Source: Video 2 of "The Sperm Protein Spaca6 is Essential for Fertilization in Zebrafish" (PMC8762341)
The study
The authors make zebrafish lacking Spaca6, a testis-expressed sperm membrane protein, and compare mutant with wild-type sperm in several assays to ask what the protein does in fertilization.

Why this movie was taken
It is part of the comparison of mutant and wild-type sperm, here with whole eggs still in their coat. Left panel: wild-type sperm; right panel: spaca6-/- ("Spaca6 KO") sperm; both with wild-type eggs. The view is centred on the micropyle region; the micropyle is a funnel-shaped structure in the egg coat and the only sperm entry point in fish. Red is MitoTracker Deep Red, a mitochondrial dye used to label the sperm; grey is transmitted light. Unactivated eggs were held in agarose moulds, the medium was replaced with E3, and stained sperm were added close to the egg during imaging (20x water-dipping objective). The printed clock (mm:ss, counted from sperm addition) runs from 00:00 to 04:14 over 101 frames, about 2.5 s apart if evenly spaced. Scale bar 50 µm.

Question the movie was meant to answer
How do wild-type and spaca6-/- sperm behave around the micropyle over time, and do they differ?

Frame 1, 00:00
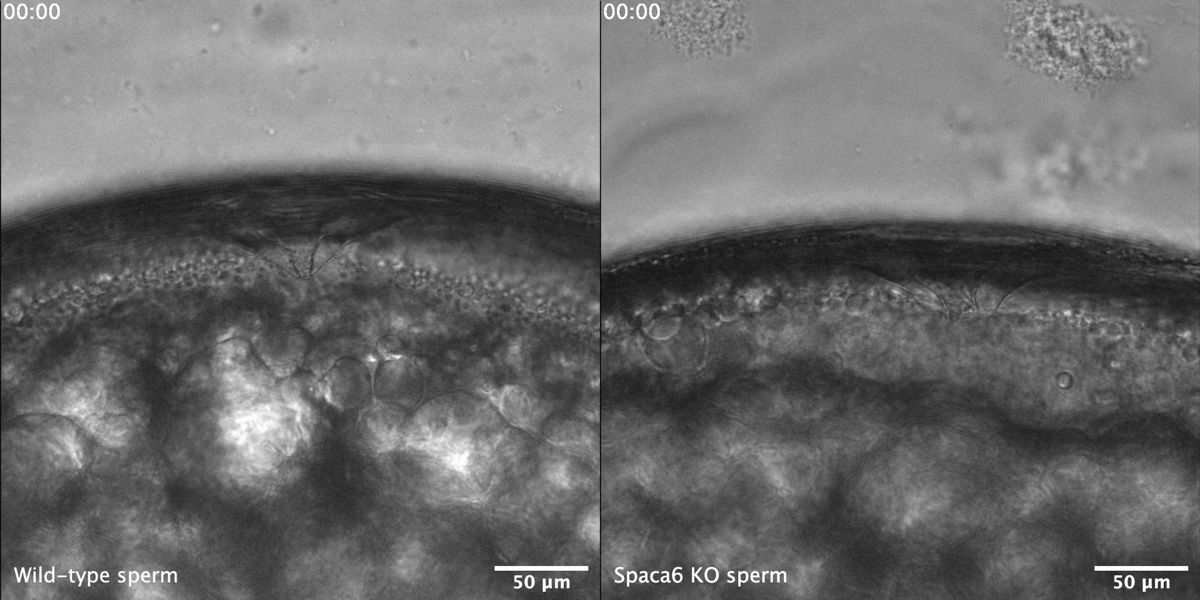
Each panel shows a wild-type zebrafish egg just as it meets water and sperm. The chorion, the dark, finely layered band, seals the egg except at the micropyle, whose funnel walls converge through the coat onto the egg surface. Fish sperm have no acrosome to digest a way in (PMC8488580), so they must find this opening and swim down it to reach the one patch of membrane where they can bind and fuse. Time is short: fresh water triggers sperm motility, which fades over the following minutes, and also activates the egg even without sperm. Activated eggs release their cortical granules and lift the chorion, pulling the micropyle away from the membrane.

In mice, SPACA6 is needed for sperm-egg fusion (PMC7261011). This assay asks about earlier steps: can sperm lacking Spaca6 still reach, enter and stay in the micropyle?

At 00:00 neither egg shows clear signs of activation. The chorion lies close to the egg, and the funnel tip reaches its surface. Beneath the coat, the left egg has a dense row of small round vesicles, probably undischarged cortical granules, above larger yolk globules. No MitoTracker-labelled sperm are visible in either panel, so the approach has yet to begin here; the granular clumps outside the right egg carry no label and remain unidentified.

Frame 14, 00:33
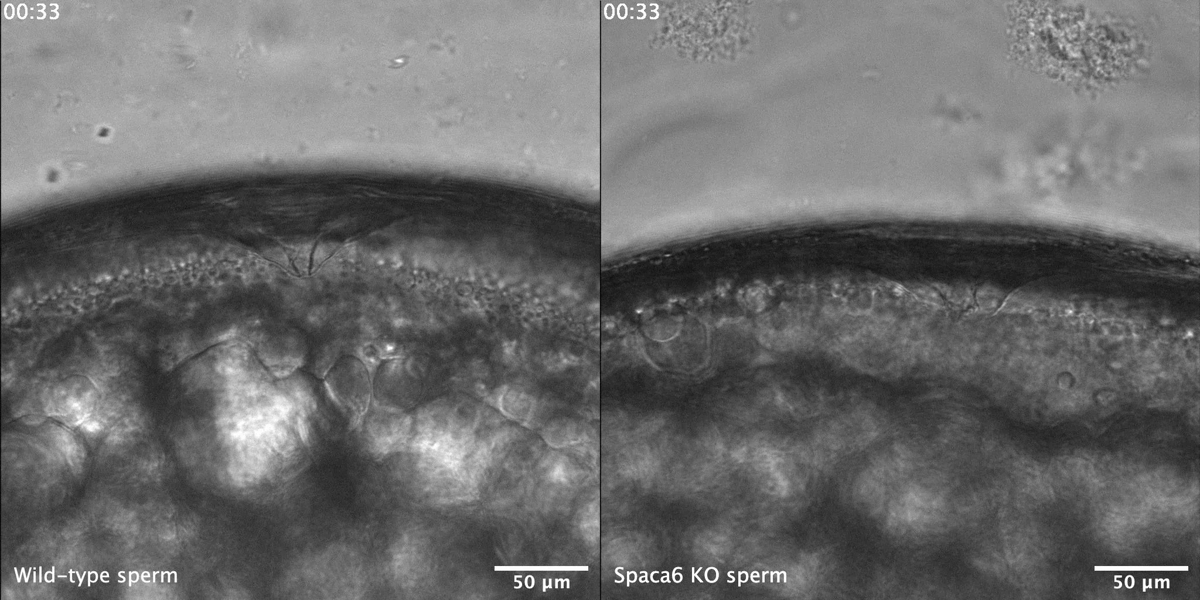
Both eggs are still largely in the waiting phase, with the micropyle open and docked on the egg surface, but the first wild-type sperm has already passed. At 00:20 a single MitoTracker spot lies on the outer coat about 150 µm from the micropyle; it was absent at 00:17 and is gone again at 00:22, as expected of a swimmer crossing a thin focal plane. No labelled Spaca6-deficient sperm has come into view, and one wild-type visit is too little to compare the genotypes. New particles drift into the medium, including dark specks above the left egg by 00:33; without label they cannot be told apart as sperm or debris.

Neither egg shows clear activation. The left egg keeps its row of cortical vesicles, and no perivitelline space opens under either chorion, so both funnel tips still meet the egg. Activation in water takes time to become visible, so its early calcium signalling could already be under way unseen. Deeper in the left egg, yolk globules shift slightly against one another, which could be slow cytoplasmic movement or a small change in focus.

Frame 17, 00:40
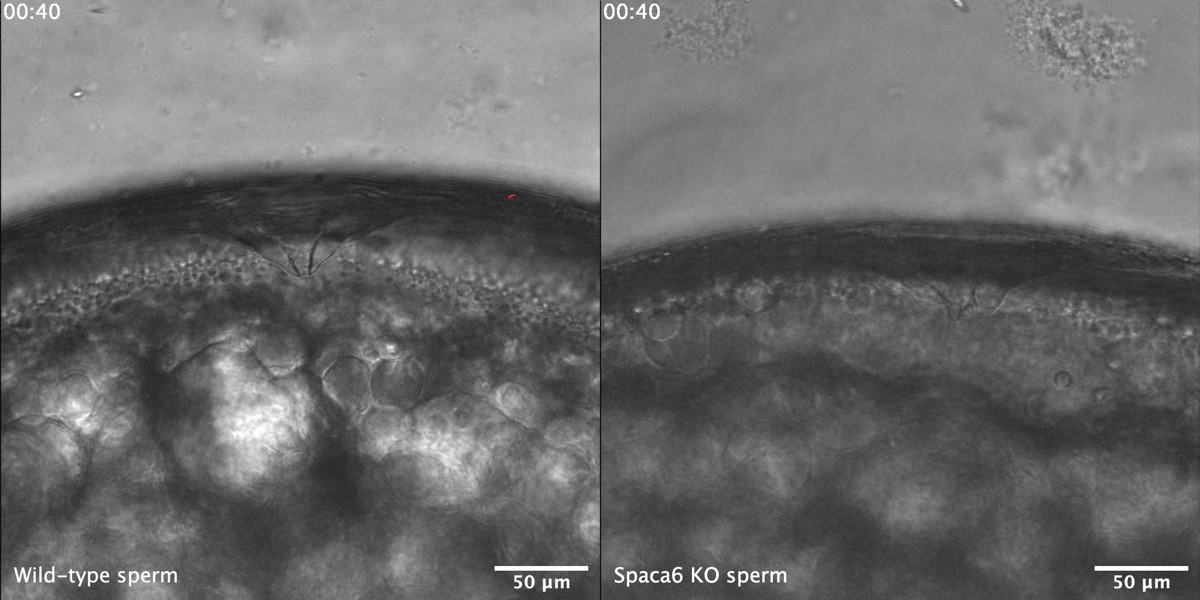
Another wild-type sperm reaches the coat: at 00:40 a single short MitoTracker spot lies along the outer part of the chorion, roughly 110 µm to the side of the micropyle and on the opposite side from the one seen at 00:20. The dye marks the mitochondria packed just behind the sperm head, which supply ATP to the beating tail. The spot was absent at 00:38, so the sperm either swam or was carried into the focal plane within about 2.5 s. One appearance cannot show whether it is heading for the funnel. Fish sperm are thought to search the coat by touch, guided by molecules tethered around the micropyle, rather than being drawn to the egg from afar (PMC4749565).

No Spaca6-deficient sperm is visible yet, but two isolated wild-type arrivals are too few to call a difference; local delivery of sperm could explain it. Both eggs still look unactivated, with the funnels meeting the egg surface and cortical vesicles retained in the left egg; the right egg's overall dimming includes the medium, so it reflects illumination. Yolk globules in the left egg keep shifting and rounding slightly.

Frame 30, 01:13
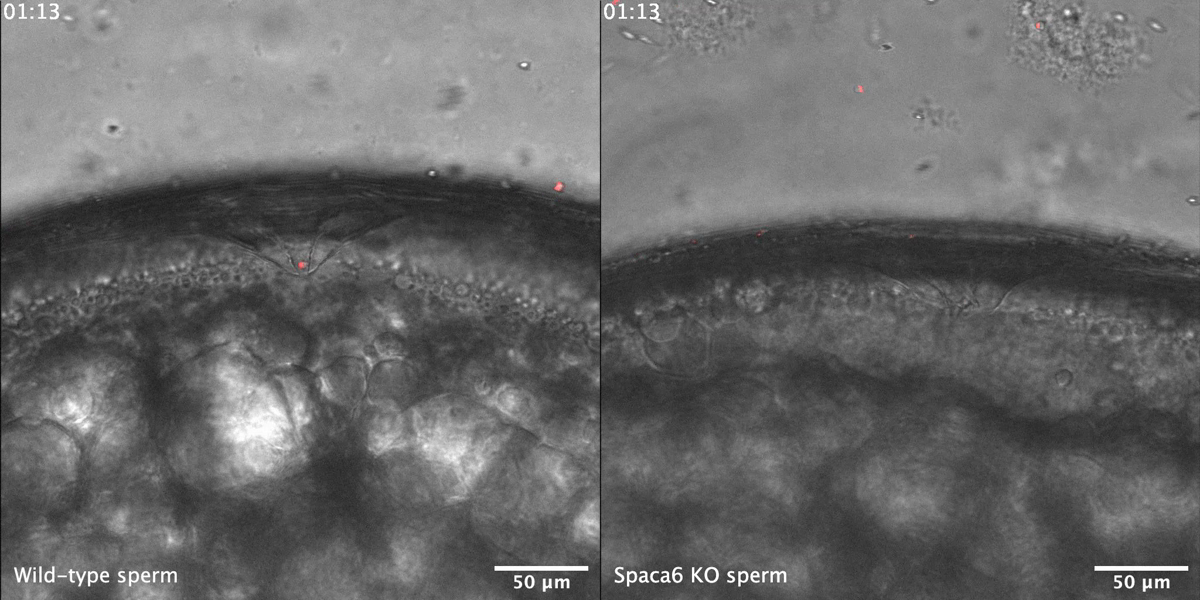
A wild-type sperm has now entered the micropyle. Its MitoTracker-labelled midpiece is absent from the funnel at 01:03, lies just above the tip at 01:06, and is in almost the same place at 01:13. Other wild-type sperm appear along the coat or in the medium and are gone a few seconds later, crossing the focal plane. The one in the funnel stays, probably because the narrow canal stops it or because its head has met the egg. Binding and fusion cannot be told apart here, since the dye marks mitochondria rather than membranes.

Spaca6-deficient sperm have also arrived. Label first appears on one granular clump at 00:53, where it stays put, and a mutant sperm is on the coat at 00:58, far from the funnel. By 01:13 several lie in the medium and along the chorion, one roughly 30 µm to the side of the funnel. A small, faint spot between the funnel walls at 01:11, gone at 01:13, is probably a first mutant visit to the micropyle. They can therefore reach the coat within seconds of the wild-type sperm, and the small delay may only reflect delivery.

Both funnels still meet the egg, with no clear chorion lifting.

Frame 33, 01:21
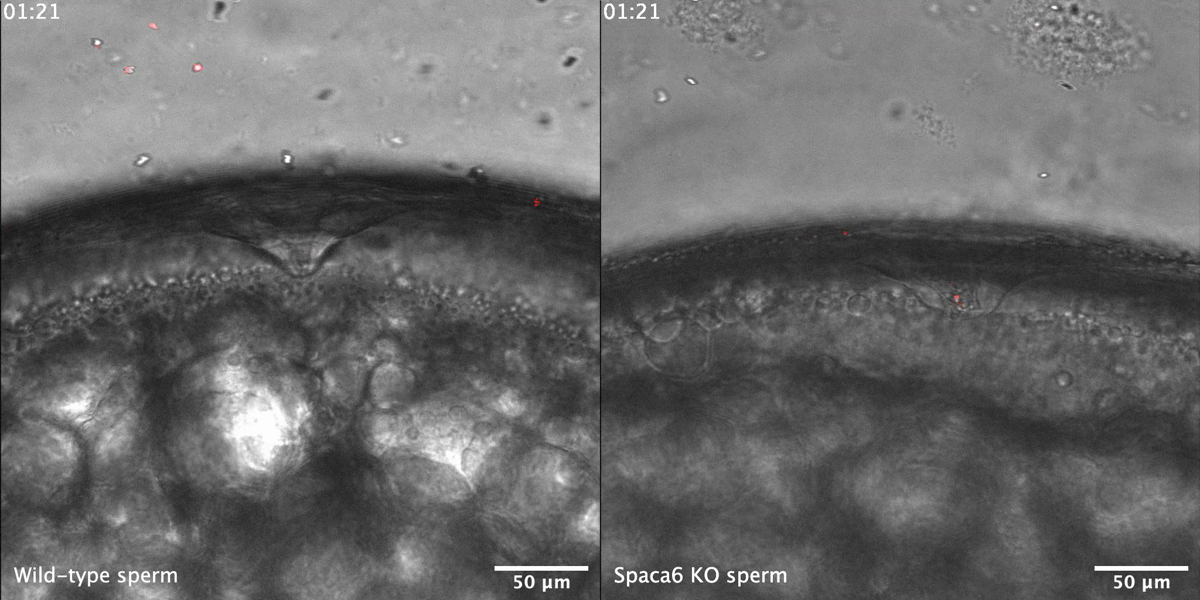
Spaca6-deficient sperm are now clearly inside the micropyle, so sperm lacking the protein can find and get into the only way through the coat. At 01:16 three separate MitoTracker spots lie between the funnel walls, spread over about 12 µm, too far apart for one midpiece, so more than one sperm has probably entered. Their label is strongest at 01:18 and weaker but still present at 01:21. Others remain along the coat.

The wild-type midpiece seen in the funnel at 01:13 fades at 01:16, is barely detectable at 01:18 and is gone by 01:21. It may have moved into the egg, slipped deeper or backed out. However, the coat, cortical vesicles and yolk globules all change appearance over the same seconds, so a shift of the egg or the focus could equally hide it. This loss is not evidence of fusion, nor yet a difference between genotypes. More wild-type sperm are arriving in the medium. Both funnels still meet the egg, and the left egg keeps its cortical vesicles.

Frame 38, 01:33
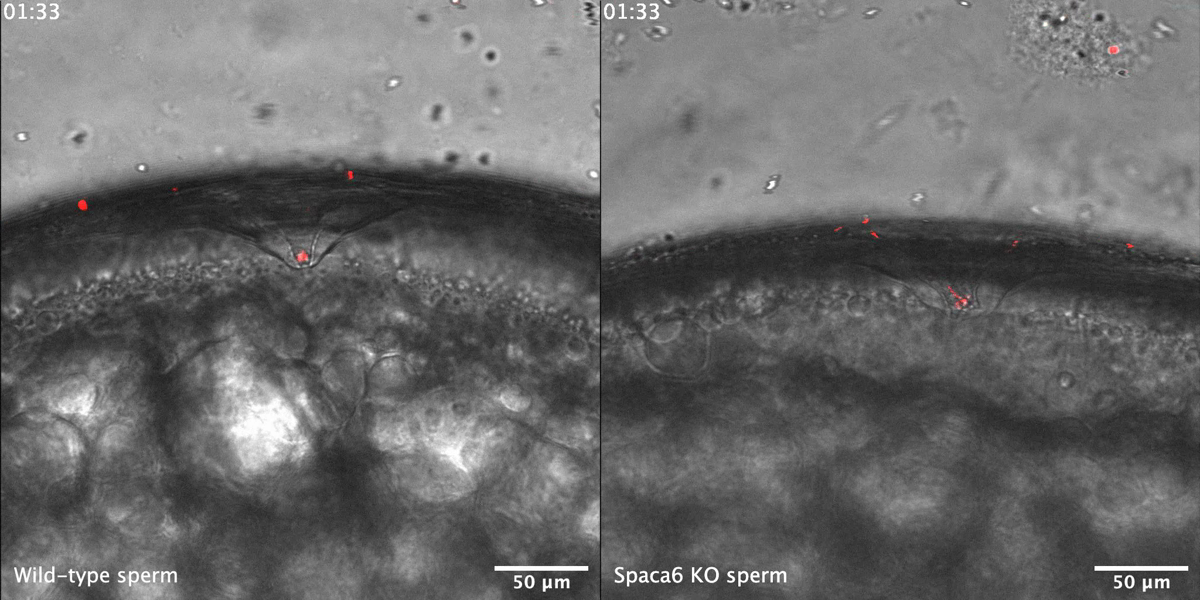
Sperm of both genotypes are now gathering inside the micropyle, so Spaca6-deficient sperm not only enter but also accumulate near the egg surface. Their MitoTracker signal dims at 01:23, then grows into a cluster; by 01:33 it resolves into several spots spread over roughly 12 µm, more than one midpiece should span. More mutant sperm arrive along the coat above the funnel, so guidance and motility look largely intact, probably leaving any defect to a later step.

In the wild-type micropyle, the label returns faintly at 01:26 and strengthens through 01:33 just above the tip, probably from more than one sperm. The yolk globules and funnel walls change appearance over the same seconds, so some of this may be earlier sperm coming back into focus. That weakens the idea that the earlier loss marked entry into the egg.

To the sides of each funnel the coat and the egg cortex lie only about 2 µm farther apart than at the start, too little to call chorion lifting. Crowding shows retention in the funnel, but not binding or fusion.

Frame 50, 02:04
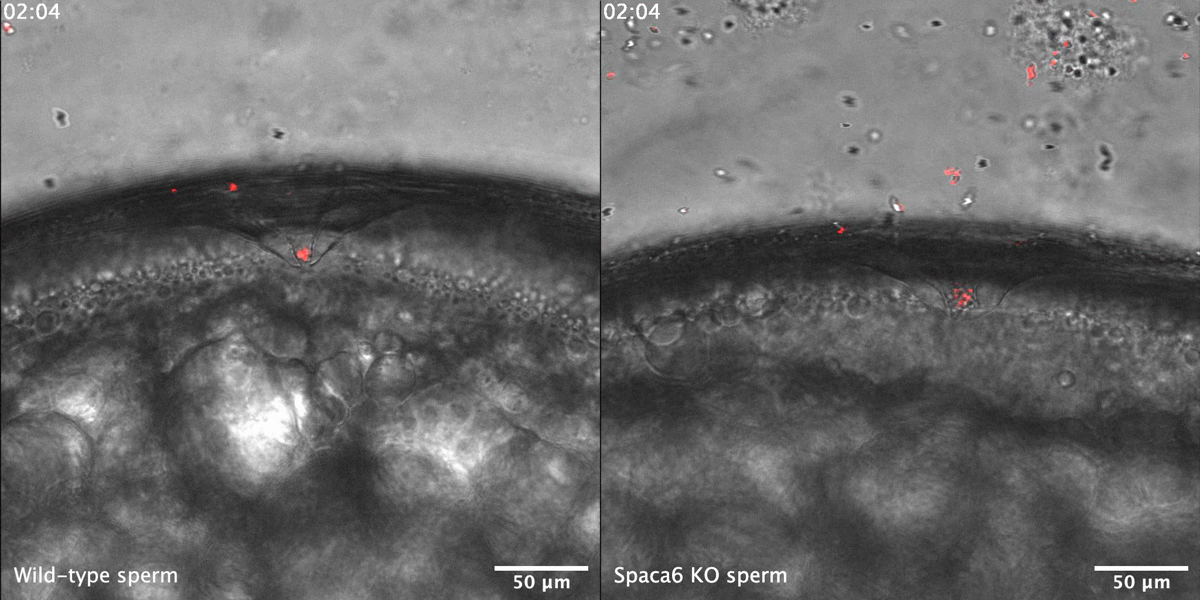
Sperm of both genotypes now stay packed in the micropyle, so losing Spaca6 does not stop sperm from accumulating next to the egg. The wild-type MitoTracker cluster grows by about half by 01:41, then holds its size and place just above the tip. The mutant cluster keeps changing pattern and by 02:04 is a group of separate spots 10 to 14 µm across. That shifting probably reflects sperm still beating or jostling; whether the tighter wild-type mass means firmer attachment or just overlapping midpieces cannot be judged here.

Not every sperm that reaches the coat finds the funnel. One wild-type sperm settles on the chorion at 01:41, 30 to 45 µm to the side of the funnel, and rocks back and forth by several micrometres between frames without net progress, as a tethered but still beating cell would. Another farther out hardly moves, perhaps stuck or losing motility. More mutant sperm gather in the medium and around the granular clump, so supply differs between the panels and cluster sizes are not a fair measure of genotype.

Both funnels still meet the egg, and the left egg keeps its cortical vesicles.

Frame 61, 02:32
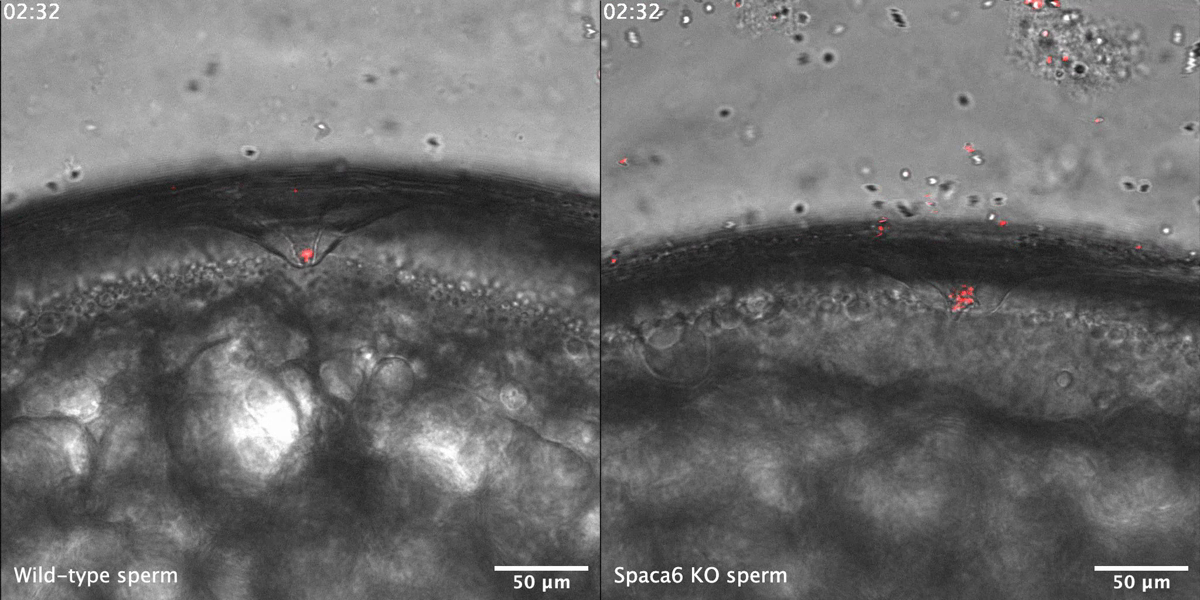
Spaca6-deficient sperm keep filling the micropyle, so the mutant pack becomes denser while the wild-type one has levelled off. The separate mutant midpieces seen at 02:04 close up by 02:14, and by 02:32 the MitoTracker cluster spans roughly 14 µm and covers about 60% more area than at 02:04, probably because more sperm have joined, although jostling and overlap contribute. Growth this late shows that mutant sperm were still being delivered or were still swimming. The wild-type cluster holds its size and place just above the tip. That fits a funnel whose narrow end stops sperm, but fewer wild-type sperm are being supplied, so the difference need not reflect genotype.

The wild-type sperm held on the chorion keeps rocking by several micrometres between frames without moving nearer, so it is probably tethered and still beating. Another faint one appears over the funnel but does not descend.

Cortical vesicles remain in the left egg, yet the gap between coat and cortex beside its funnel has widened by about 4 µm since the start, and a slighter widening shows in the right egg. This could be the slow beginning of chorion lifting after contact with water. Both funnel tips still appear to rest on the egg.

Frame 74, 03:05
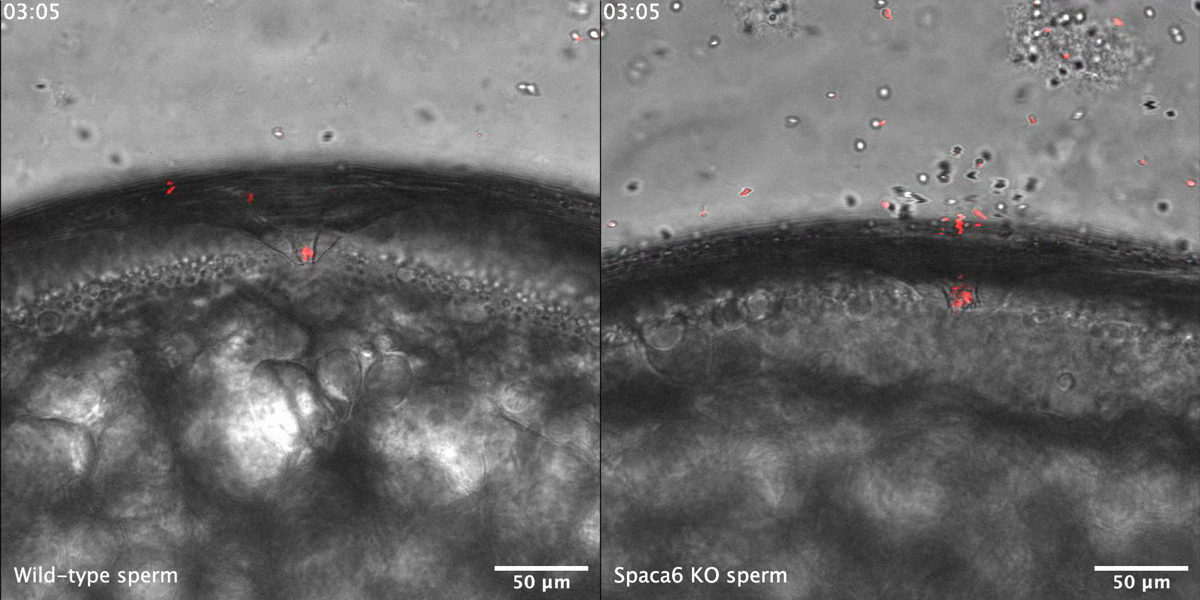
Spaca6-deficient sperm now crowd at the outer mouth of the micropyle as well as inside it, so their attraction to or retention at this site seems intact. From about 02:45 cells mass in the medium directly over the funnel but not over the coat to either side, and by 03:05 several MitoTracker-labelled midpieces sit on the chorion in line with it. The pack inside is at its fullest so far around 03:00. Single labelled spots between coat and cluster at 02:47 and 03:05 are probably further sperm descending. Guidance by the micropyle region could cause the gathering, but flow or plentiful supply could contribute.

The wild-type cluster nearly vanishes at 02:37 to 02:42 while the funnel outline blurs, then returns in place by 02:47, so those sperm remained in the funnel and only left focus. A similar focus shift probably explains the earlier loss at 01:21. Wild-type sperm also linger on the coat, the nearest about 30 µm from the funnel, without visibly reaching it.

The gap between coat and cortex beside the left egg's funnel has widened only slightly further, to nearly 5 µm more than at the start, and its cortical vesicles persist. Fusion remains unresolved for both genotypes.

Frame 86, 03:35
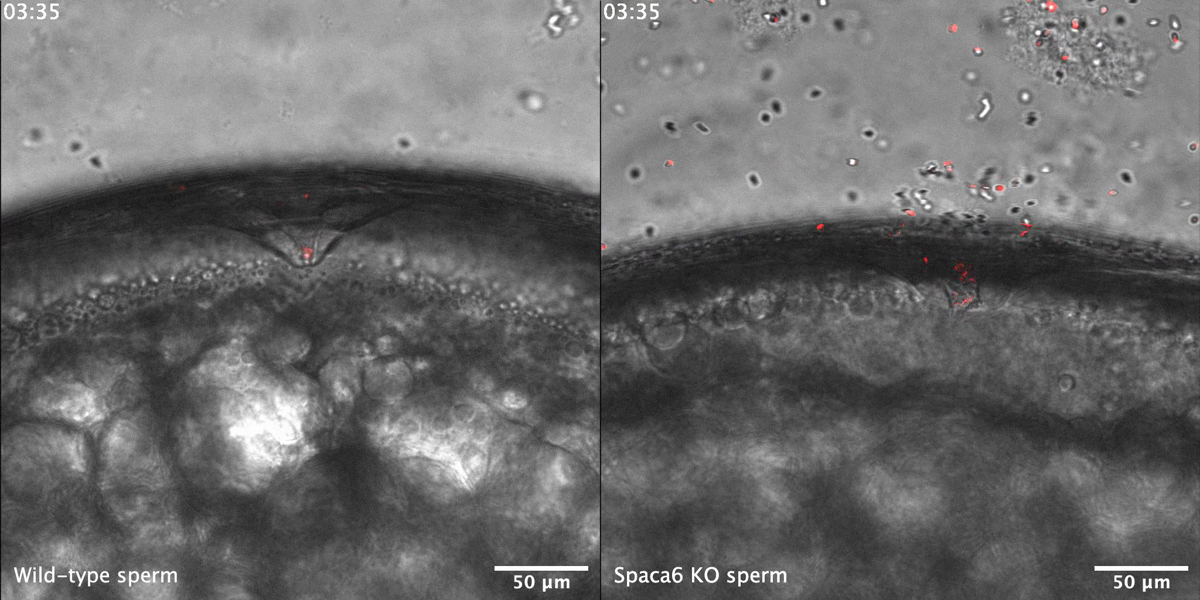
Spaca6-deficient sperm now leave the base of the micropyle in large numbers. Their pack thins between 03:10 and 03:18, losing roughly a third of its labelled area. After 03:28 what remains rises off the egg side of the canal, and at 03:35 a cloud of MitoTracker spots hangs in the middle of the coat, some 15 to 20 µm above, while only a sparse group is left below. The label at the outer mouth directly above is absent at 03:35, so the cloud most likely came up from the pack rather than down from the swarm. The egg, funnel walls and coat stay equally sharp, which argues against a focus change. The sperm could be swimming out or being pushed out together; the movie does not say which. The swarm over the funnel rearranges every few seconds, by swimming or by flow.

The wild-type cluster remains compact just above the tip, dimming at 03:15 and 03:35 as the focus shifts, which supports stable retention. The held sperm on the coat stay put, moving less than before, and a third has settled about 30 µm to the funnel's other side since 03:15.

Cortical vesicles persist in the left egg, and the gap between coat and cortex there stays about 5 µm wider than at the start.

